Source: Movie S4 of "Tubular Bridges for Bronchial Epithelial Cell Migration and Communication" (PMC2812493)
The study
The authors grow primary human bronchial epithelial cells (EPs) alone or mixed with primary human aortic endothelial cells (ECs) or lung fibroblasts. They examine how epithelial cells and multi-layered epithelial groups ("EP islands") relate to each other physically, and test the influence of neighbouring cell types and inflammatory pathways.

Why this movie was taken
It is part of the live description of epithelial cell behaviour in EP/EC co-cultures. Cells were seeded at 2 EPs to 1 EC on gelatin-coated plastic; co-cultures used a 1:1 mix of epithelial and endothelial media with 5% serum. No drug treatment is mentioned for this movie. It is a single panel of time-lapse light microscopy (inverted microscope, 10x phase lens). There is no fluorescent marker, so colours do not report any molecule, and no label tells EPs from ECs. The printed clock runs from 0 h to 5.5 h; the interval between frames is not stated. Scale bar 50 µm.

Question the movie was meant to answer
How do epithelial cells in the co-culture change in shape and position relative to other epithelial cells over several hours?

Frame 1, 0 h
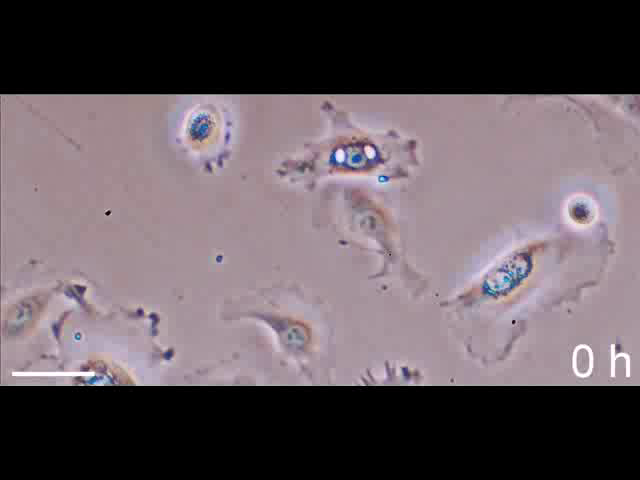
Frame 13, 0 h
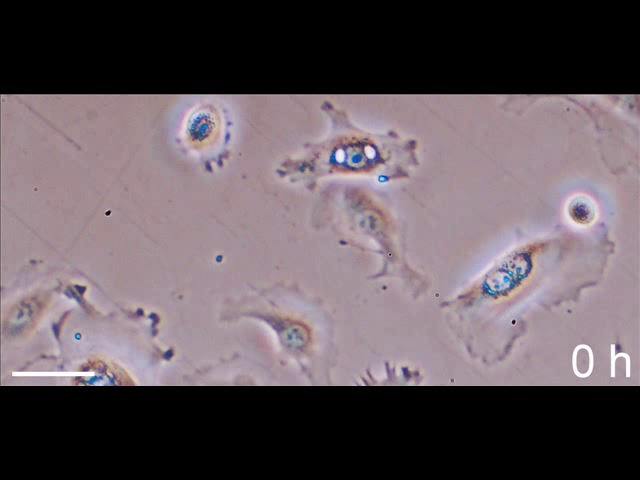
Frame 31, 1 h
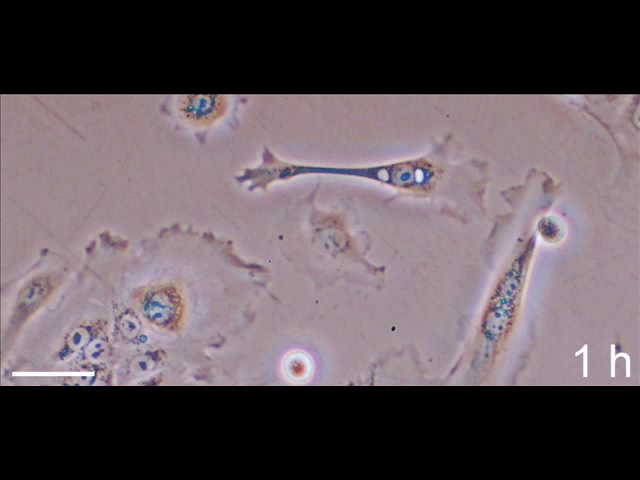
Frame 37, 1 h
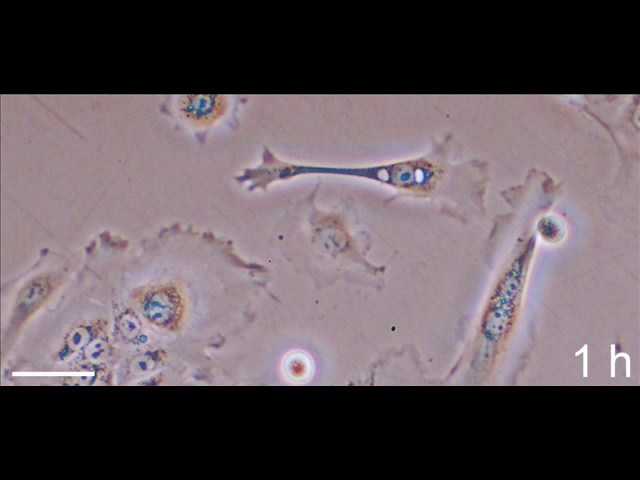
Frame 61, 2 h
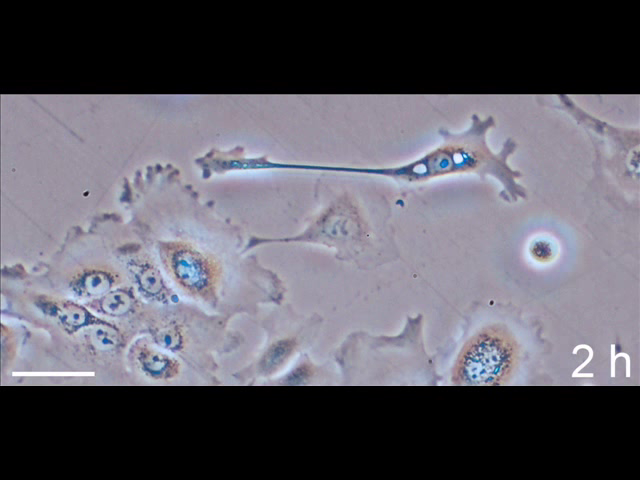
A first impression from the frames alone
A single cell makes a long bridge by stretching outward from both ends and keeps a far foot with no visible nucleus. The cell goes from about 90 µm at 0 h to about 275 µm at 4.5 h as its two ends move apart, and it ends beside two different sets of cells. The far end has granules and protrusions but no visible nucleus, and it persists for hours rather than retracting. Known routes to long intercellular connections include protrusion extension and the separation of cells that were in contact. Here one cell body appears to have supplied the whole bridge, starting before its far end had any epithelial contact.

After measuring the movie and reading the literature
One airway cell stretches into a bridge
In one filmed case, an airway-type cell became a long bridge because one end with no visible nucleus crept one way while the body with the nucleus crept the other way by about the same distance, whereas the authors describe only an extension growing out of a cell.

First, what is missing: there is one cell, without membrane or DNA label, in a movie of only six stills. Whether the foot lacks a nucleus or belongs to the same cell cannot be tested here, and my automatic nucleus test failed its control, scoring the foot above most real nuclei.

What can be seen is still clear. A cell whose nucleus lies between two bright vacuoles is recognisable in all six stills. At 0 h it is a spread cell 87 µm long with a granular lobe on its left; a pale EC-like cell adjoins it below, so it is not shown to be isolated. By 1 h a thick stalk joins lobe and body. It is 215 µm long at 2.5 h and 281 µm at 4.5 h, when the stalk is a strand about 1.5 µm wide. The first reader's lengths are right.

The useful question is which end moved. The field was re-framed between stills, but scratches in the plastic give a fixed reference to 2.5 h. Against them the left tip travelled 59 µm left and the nucleus 52 µm right. Nearly all nuclear motion was over by 2 h, and tip-to-nucleus distance shrank slightly at the end (228 to 217 µm). For 4.5 and 5.5 h no direction can be given.

The left foot carries granules and ruffles and shows no nucleus by eye, though nuclei in the body and neighbours are visible at the same scale. Free plastic lay ahead of it until 2 h; by 2.5 h it met the edge of an advancing island. Fusion is not shown.

The paper describes this movie as an extension projecting from an epithelial cell to an island, and Figure S11 shows splayed tips without a nucleus. One cell supplying the bridge before contact is therefore already reported. What remains is that the body moved away about as far as the tip advanced, so this cell mixes the paper's two modes, protrusion and moving apart, also known for nanotubes.

None of five other movies repeats the sequence; all start too late to test it. S5 holds a similar foot that separates and vanishes.

Best account: bipolar stretching, about 75% likely for 0-2.5 h as a description. Its cause, such as traction or failed rear release, is inferred. A second cell or cytoplast supplying the foot, or earlier contact, remains possible. This is a modest new case of a known kind, counted once.

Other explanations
1. Filopodia-like extension from a stationary cell (authors' caption): partly right, since the tip advances 59 µm; incomplete, since the nucleus moves 52 µm the other way over fixed scratches. About 10% as sole account.
2. Two cells separating, the foot belonging to a second cell or cytoplast: no boundary seen at 0-1 h and no nucleus seen in the foot, but no label, and contact before 0 h is unknown. About 12%.
3. Ordinary migration with a stuck tail: the left end advances outward and ruffles at 0-2.5 h, against a passive tail then; the lack of data after 2.5 h leaves it possible later. About 10% as whole account.
4. Midbody bridge after division: one nucleus, none seen in the foot; under 3%.
5. Stage shift, splice or wrong cell: re-framing is real but corrected to 2.5 h, and vacuoles mark the cell. Does not explain the lengthening.

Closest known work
Nearest, opened: PMC2812493 (source): this same cell, reported as an extension projecting from an epithelial cell. What is left as new: in this one cell the body also moved away, by about as much as the tip advanced, combining the paper's two modes.
PMC13237313 (2026 nanotube review, passages opened): protrusion and dislodgement modes, both seen in zebrafish gastrula; differs in thinner nanotubes and no such single-cell case in the passages read.
PMC3302868 (mesothelioma, passages opened): tubes formed by extension from one cell or by two cells moving apart, the latter lasting 7-10 h; differs in needing two cells for the second mode.
PMC7407199 (Nckap1-null fibroblasts, passages opened): about 30% elongated, microtubule-enriched protrusions, body pulled along; mutant and one-directional.
PMC7477119, PMC7463699, PMC10150694: abstracts only; tethered migration, rear stabilisation, competing leading edges.
Seven searches gave no closer match in titles and abstracts; that is not proof of absence.

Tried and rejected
Automatic nucleus detector: failed its positive control and ranked the foot above most real nuclei; not used as evidence. First registration attempt crashed on a software argument, replaced by scratch templates and masked correlation; neither registers 4.5-5.5 h, and masked correlation failed for 0 to 1 h. Figure 6A-B as stills of this movie: rejected, different cells. S5 and S6 as repeats: rejected, cells already attached at 0 h.

